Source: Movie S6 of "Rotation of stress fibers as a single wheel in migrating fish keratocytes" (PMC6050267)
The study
The authors film the actin cytoskeleton in 3D in live keratocytes, the crawling wound-healing cells of fish skin, cultured from scales of the cichlid Theraps nicaraguense. They ask what the stress fibers of the cell body do in crawling. The paper describes a crescent-shaped lamellipodium at the front and a spindle-shaped cell body at the rear.

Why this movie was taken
To examine the stress fibers when the leading edge of a migrating keratocyte is cut off with a glass microneedle. No drug is used. F-actin is labelled with Alexa Fluor phalloidin electroporated into the live cell (dye colour not stated for this movie; shown in grey). Each 3D image is built from confocal sections 0.5 µm apart, about 40 per stack. Stacks were repeated every 5 s; playback is 50 times real time. In the matching figure the cut falls between 5 and 10 s. One view; no clock or scale bar is visible in the first and last frames.

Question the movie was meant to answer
What do the stress fibers in the cell body do after the leading edge is cut off?

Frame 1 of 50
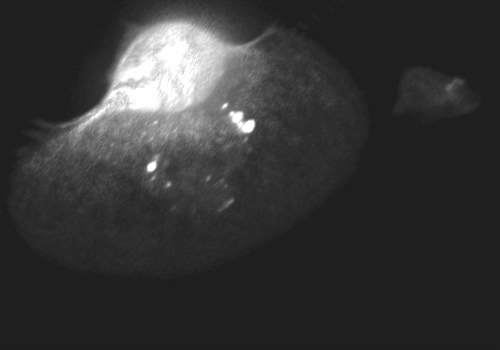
The keratocyte is still whole, with its crawling machinery in the usual arrangement: a broad lamellipodium in front of a thick, compact cell body. From other work, branched actin grows at the leading edge and pushes the membrane forward, adhesions grip the substrate, and myosin II contracts the actin at the rear, bringing the body along. Phalloidin marks only F-actin, so the even, dim signal across the lamellipodium fits a thin actin meshwork. The far stronger signal in the body reflects both its thickness and dense actin; streaks there are probably stress fibers, which in keratocytes run between the two flanks, across the direction of crawling [PMC12582641]. Saturation hides many of them.

Actin bundles run from the body along the rear margin to both flanks, where they probably carry tension between body and adhesions; fine strands trailing from one flank look like retraction fibers. The bright foci and short streaks within the lamellipodium may be adhesion-linked actin or phalloidin-rich clumps. A small separate piece lies just outside the near flank. Since the cell is about to be cut, it may be the needle tip waiting there, with stray signal or stuck debris on it, rather than a cell fragment.

Cutting off the leading edge will remove the protruding front and its mechanical link to the body. If the stress fibers depend on that front, their behavior should stop or change; if they work on their own, it should persist. One frame cannot yet show their motion.

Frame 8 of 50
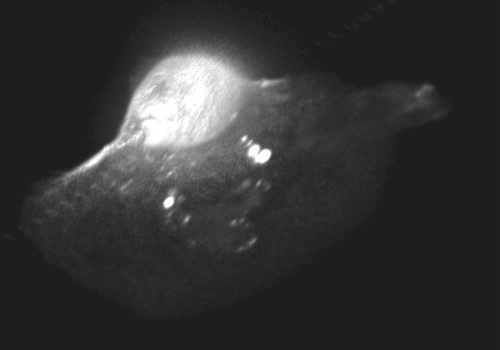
The keratocyte is still crawling as one unit: over about 35 s, body and leading edge advance by nearly the same distance, so protrusion in front and retraction behind stay matched. The trailing strands at one flank are mostly gone and the rear bundle there now looks straighter and sharper, probably as adhesions release under myosin tension. The bright lamellipodial foci travelled with the body, which weakens my adhesion reading, since actin held by adhesions should stay nearly fixed on the substrate; carried clumps or vesicles fit better.

Within the body the F-actin is itself on the move. Its streaks travel forward about 1.3 times as fast as the body's outline, so they pass across the body from rear toward front. That is what stress fibers on the upper side should do if the body rolls, as reported for keratocyte bodies [PMC12582641], although forward flow of actin over the top would look the same and the underside is not seen.

The piece outside the near flank held its place for 30 s while the cell crawled toward it, and only in the last frame does it stretch into the lamellipodium. A cell fragment would not do this so abruptly; it is most likely the needle tip starting its stroke, so the sheet spanning the gap is probably the moving tip or membrane caught on it. No severed front is visible yet.

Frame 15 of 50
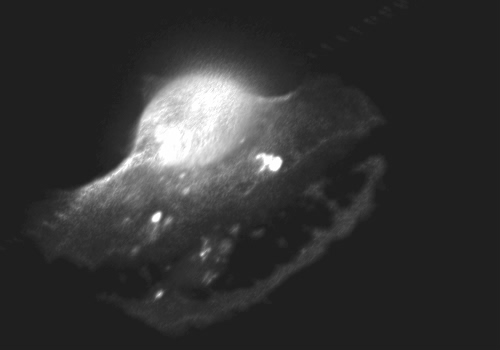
The needle has cut off the keratocyte's leading edge, yet the cell resumes crawling almost at once and starts to rebuild a front. Between 35 and 40 s the tip sweeps from the near flank to the far flank, severing a crescent of lamellipodium, dragging a lamellar focus sideways with it, and leaving actin-containing remnants in a gap; it is gone one frame later. The crescent stops advancing, slips back slightly and stays spread, so it is probably still adherent but no longer protruding.

The body slows to about a third of its speed in the interval of the cut, recovers to about 80% in the next, then declines to nearly 60% by 70 s. The streaks inside it slow with it during the cut, then again run forward about 1.3 times as fast as its outline, the same ratio as before. The forward sweep of body F-actin, as expected of rolling stress fibers, therefore does not need the original leading edge.

From about 10 s after the cut, a faint, smooth-edged sheet grows out ahead of the ragged cut edge, about as fast as the old leading edge had moved and faster than the body. This is most likely new lamellipodium, dim because the meshwork is thin or its fresh actin has bound little phalloidin. The truly front-less period was thus brief, and renewed protrusion may already be helping the body forward.

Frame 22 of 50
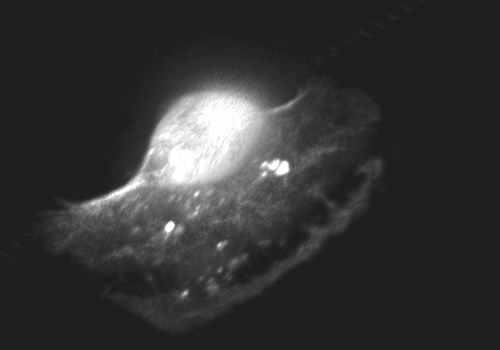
The cell body keeps advancing behind a newly growing front: over about 35 s it moves steadily, at about 60% of its pre-cut speed, toward the severed crescent, which stays almost fixed. The crescent therefore cannot be leading the cell by its own crawling, though as an adherent anchor it could still take some pull through remaining strands.

The faint sheet now extends much of the way across the gap and fills with F-actin. Its outer edge keeps outrunning the body and slows as it nears the crescent, first reaching it between the remnants toward the end of this interval. An advancing margin supports renewed lamellipodium; refilling of a membrane sheet that was never completely cut is less likely but not excluded. Phalloidin probably enters as labelled actin is recycled or carried forward.

At the rear, the flank bundle sharpens as the margin draws in, leaving short strands behind, consistent with myosin-driven retraction. A dark pocket opens between this margin and the dense body actin. The streaks within the body run forward about 1.5 times as fast as its outline, so the rear-to-front sweep expected of rolling stress fibers continues a minute and more after the cut. Rolling remains an inference, since only one view is shown and the return along the underside is not visible.

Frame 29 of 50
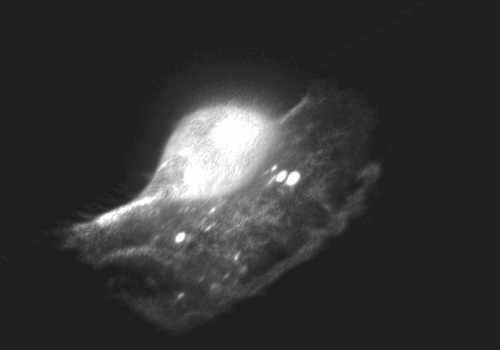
The keratocyte body keeps pulling itself forward at a steady creep, about half its pre-cut speed, closing on the severed crescent, which still barely moves. The bright foci behind the cut travel almost in step with the body, whereas those beside the crescent stay put, so the lamella moves with the body while the crescent is probably held by its own adhesions.

Tension seems to shape the rear: the short bundle at the near flank straightens from a curve, and the far flank draws in, its bundle brighter and bristling with probable retraction fibers. A curved actin band forms beside the gap on that flank, perhaps meshwork compacted by contraction or a new lamellipodial edge. Elsewhere the regrown sheet has met the crescent along its middle and F-actin fills most of the gap, so renewed protrusion has been contributing but is now running out of free space there.

The streaks within the body still move forward faster than the body itself, by a factor of about 1.4, so the sweep attributed to rolling stress fibers goes on. The two brightest masses keep their arrangement; being saturated, they reveal no motion of their own, and it is the streaks between them that carry the evidence.

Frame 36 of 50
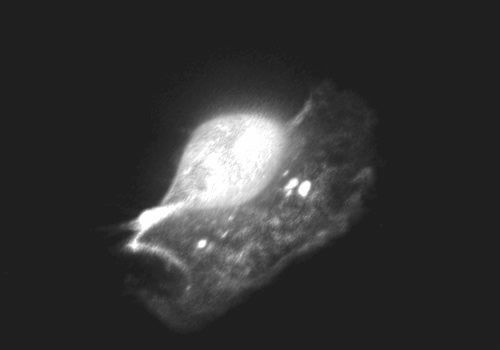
The keratocyte's far flank is now collapsing inward, probably because its adhesions are giving way under myosin tension. Its tip draws in slowly at first, then faster over the last 10 to 15 s, while the actin bundle shortens into a thick, bright knot with fibers trailing behind. The brightening fits existing F-actin being packed together, though new assembly cannot be excluded.

The curved band beside the gap sharpens into a concave arc meeting the bundle at a bright point, probably a remaining adhesion. A concave edge that retracts favours contraction over the new lamellipodial edge I considered earlier. The far-flank end of the crescent starts to slide inward too, while its middle, now almost abutted by lamellar actin, barely moves.

As this flank gives way, the body turns toward the near flank without speeding up much, so its advance is not simply recoil from the release. A review proposes that the side whose stress fibers contract more swings forward and turns the cell to the opposite side [PMC12582641]; the turn fits that, but also fits loss of grip on one side. The lamellar focus nearest this flank shifts farther than those on the other side, suggesting the meshwork is being drawn inward. Streaks in the body keep sweeping forward about 1.4 times as fast as its outline and its lower bright mass breaks up, so the motion expected of rolling continues.

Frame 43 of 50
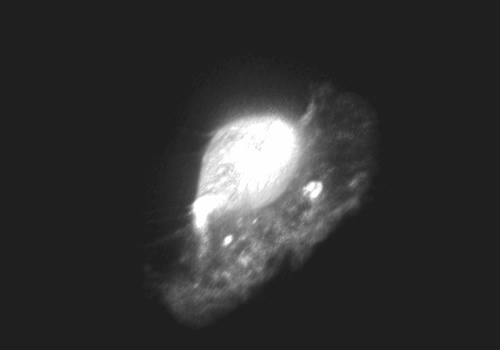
The keratocyte finishes pulling in its far flank. The tip draws in quickly, then slows as it reaches the body, as expected when contraction has shortened most of the slack. The rear bundle and concave arc fold together into a dense knot, leaving long retraction fibers. The bright point I read as a remaining adhesion moved in with them, so it had either released or was sliding.

The lamellar focus near this flank is carried farther than the body itself, and the pair on the other side closes into a cluster, so the meshwork is probably being compacted. The body now heads almost straight for the near flank, at a steady pace and again without a recoil surge. The crescent's far-flank end is drawn inward about as far as the body moves, so its adhesions there are probably slipping, while its near-flank end holds. Its middle margin dents inward where lamellar actin has met it, suggesting local retraction or tearing rather than renewed protrusion there.

Within the rounding body the bright masses merge toward the leading side. Streaks still visible toward the rear run forward about 1.6 times as fast as the body's outline, so the sweep expected of rolling stress fibers persists; part of the excess may now be actin dragged in from the collapsing flank.

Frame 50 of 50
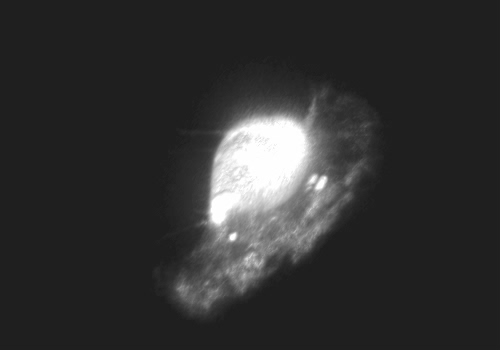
The keratocyte body is slowing down: it still gains ground on its own lamella, but its speed falls to about a third, and at the end nearly a fifth, of that before the cut. The knot from the collapsed far flank is reeled into the rear corner, leaving retraction fibers behind, so contraction outlasts the flank's release. The lone focus beside the knot now moves less than half as far as the body, reversing the previous interval, when it was carried farther. The body and lamella are therefore not locked together. The body could be sliding over or rolling across the meshwork, or compressing it in front. The paired foci separate again, so their earlier closing was weak evidence for compaction.

The crescent's far-flank end draws in more slowly than before, but its front corner now pulls back as well and its F-actin looks denser and more ragged, probably because its adhesions keep yielding. No sustained front protrusion is visible, and the slowing body fits a cell that has used up the free space and traction of its regrown front.

The streaks that remain visible still drift forward somewhat faster than the body, by about 1.3 times, but saturation leaves few to follow and the steps are small, so this is the weakest evidence for rolling in the movie.

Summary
The intact keratocyte couples a thin lamellipodial actin meshwork in front to a dense, actin-rich body behind. From other work, actin growth pushes the front while myosin II contracts the rear. For the first ~35 s, body and lamellipodium advance together, and streaked F-actin within the body moves forward about 1.3 times as fast as the body itself. Between ~35 and 40 s the needle sweeps across the lamellipodium and cuts away a crescent. The body slows to about a third of its speed for one interval, recovers to about 80%, then declines to roughly half.

The crescent, probably still adherent, stops advancing and barely moves at first. From ~10 s after the cut a dim sheet grows out of the cut edge about as fast as the old front had moved, meets the crescent along its middle between ~100 and 140 s and fills with F-actin by ~175 s. Around 140–210 s the far flank collapses: its rear bundle and a concave actin arc fold into a dense knot, leaving retraction fibers, consistent with adhesion failure under myosin tension. The body turns toward the near flank as this happens. By 245 s the knot sits at the body's rear corner, the far end of the crescent has been drawn in, and the body has nearly stopped.

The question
After the cut, the F-actin streaks of the cell body keep moving. They slow with the body during the cut itself, then travel from rear toward front at about 1.3–1.6 times the body's speed (frames 10–43), at least the excess seen before it (about 1.3). The stress fibers therefore do not become static or merely ride along when the leading edge is lost. This is what the upper side of a rolling body should show, and stress fibers are reported to rotate with the keratocyte body [PMC12582641].

Two limits remain. The movie shows one view, so the return of fibers along the underside is not seen, and forward flow of actin over the top would look similar; saturation also hides many fibers, especially near the end. And the cell begins to regrow a front within about 10 s, so the movie shows independence from the original leading edge, not from all protrusion. Stress-fiber contraction as the driver is not tested here.

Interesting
1. The body veers toward the near flank as the far flank gives way (compare frames 15–29 with 36–43). Uneven anchorage may steer it, or the more strongly contracting side may swing forward, as a review proposes for keratocyte turning [PMC12582641]. The turn is certain, the cause less so. Traction force microscopy, or releasing either flank selectively, would test this.

2. A new front grows from the wound edge within about 10 s and crosses the gap toward a nearly stationary crescent (frames 10–25). Its smooth, advancing margin makes regrown lamellipodium likely; a thin uncut sheet regaining actin is the alternative. A membrane dye with labelled actin would separate the two, and Arp2/3 inhibition would test for branched growth, as well as show whether the body's F-actin keeps sweeping forward with no front at all.

3. The far flank's bundle and concave arc shorten and condense into a knot (frames 29–50). Contraction may outlast the adhesions opposing it, packing existing filaments together. Myosin-driven compaction is likely, though new assembly could add to the brightness. Imaging myosin II and an adhesion marker together, with and without blebbistatin (using a photostable form), would show whether adhesion loss precedes collapse.

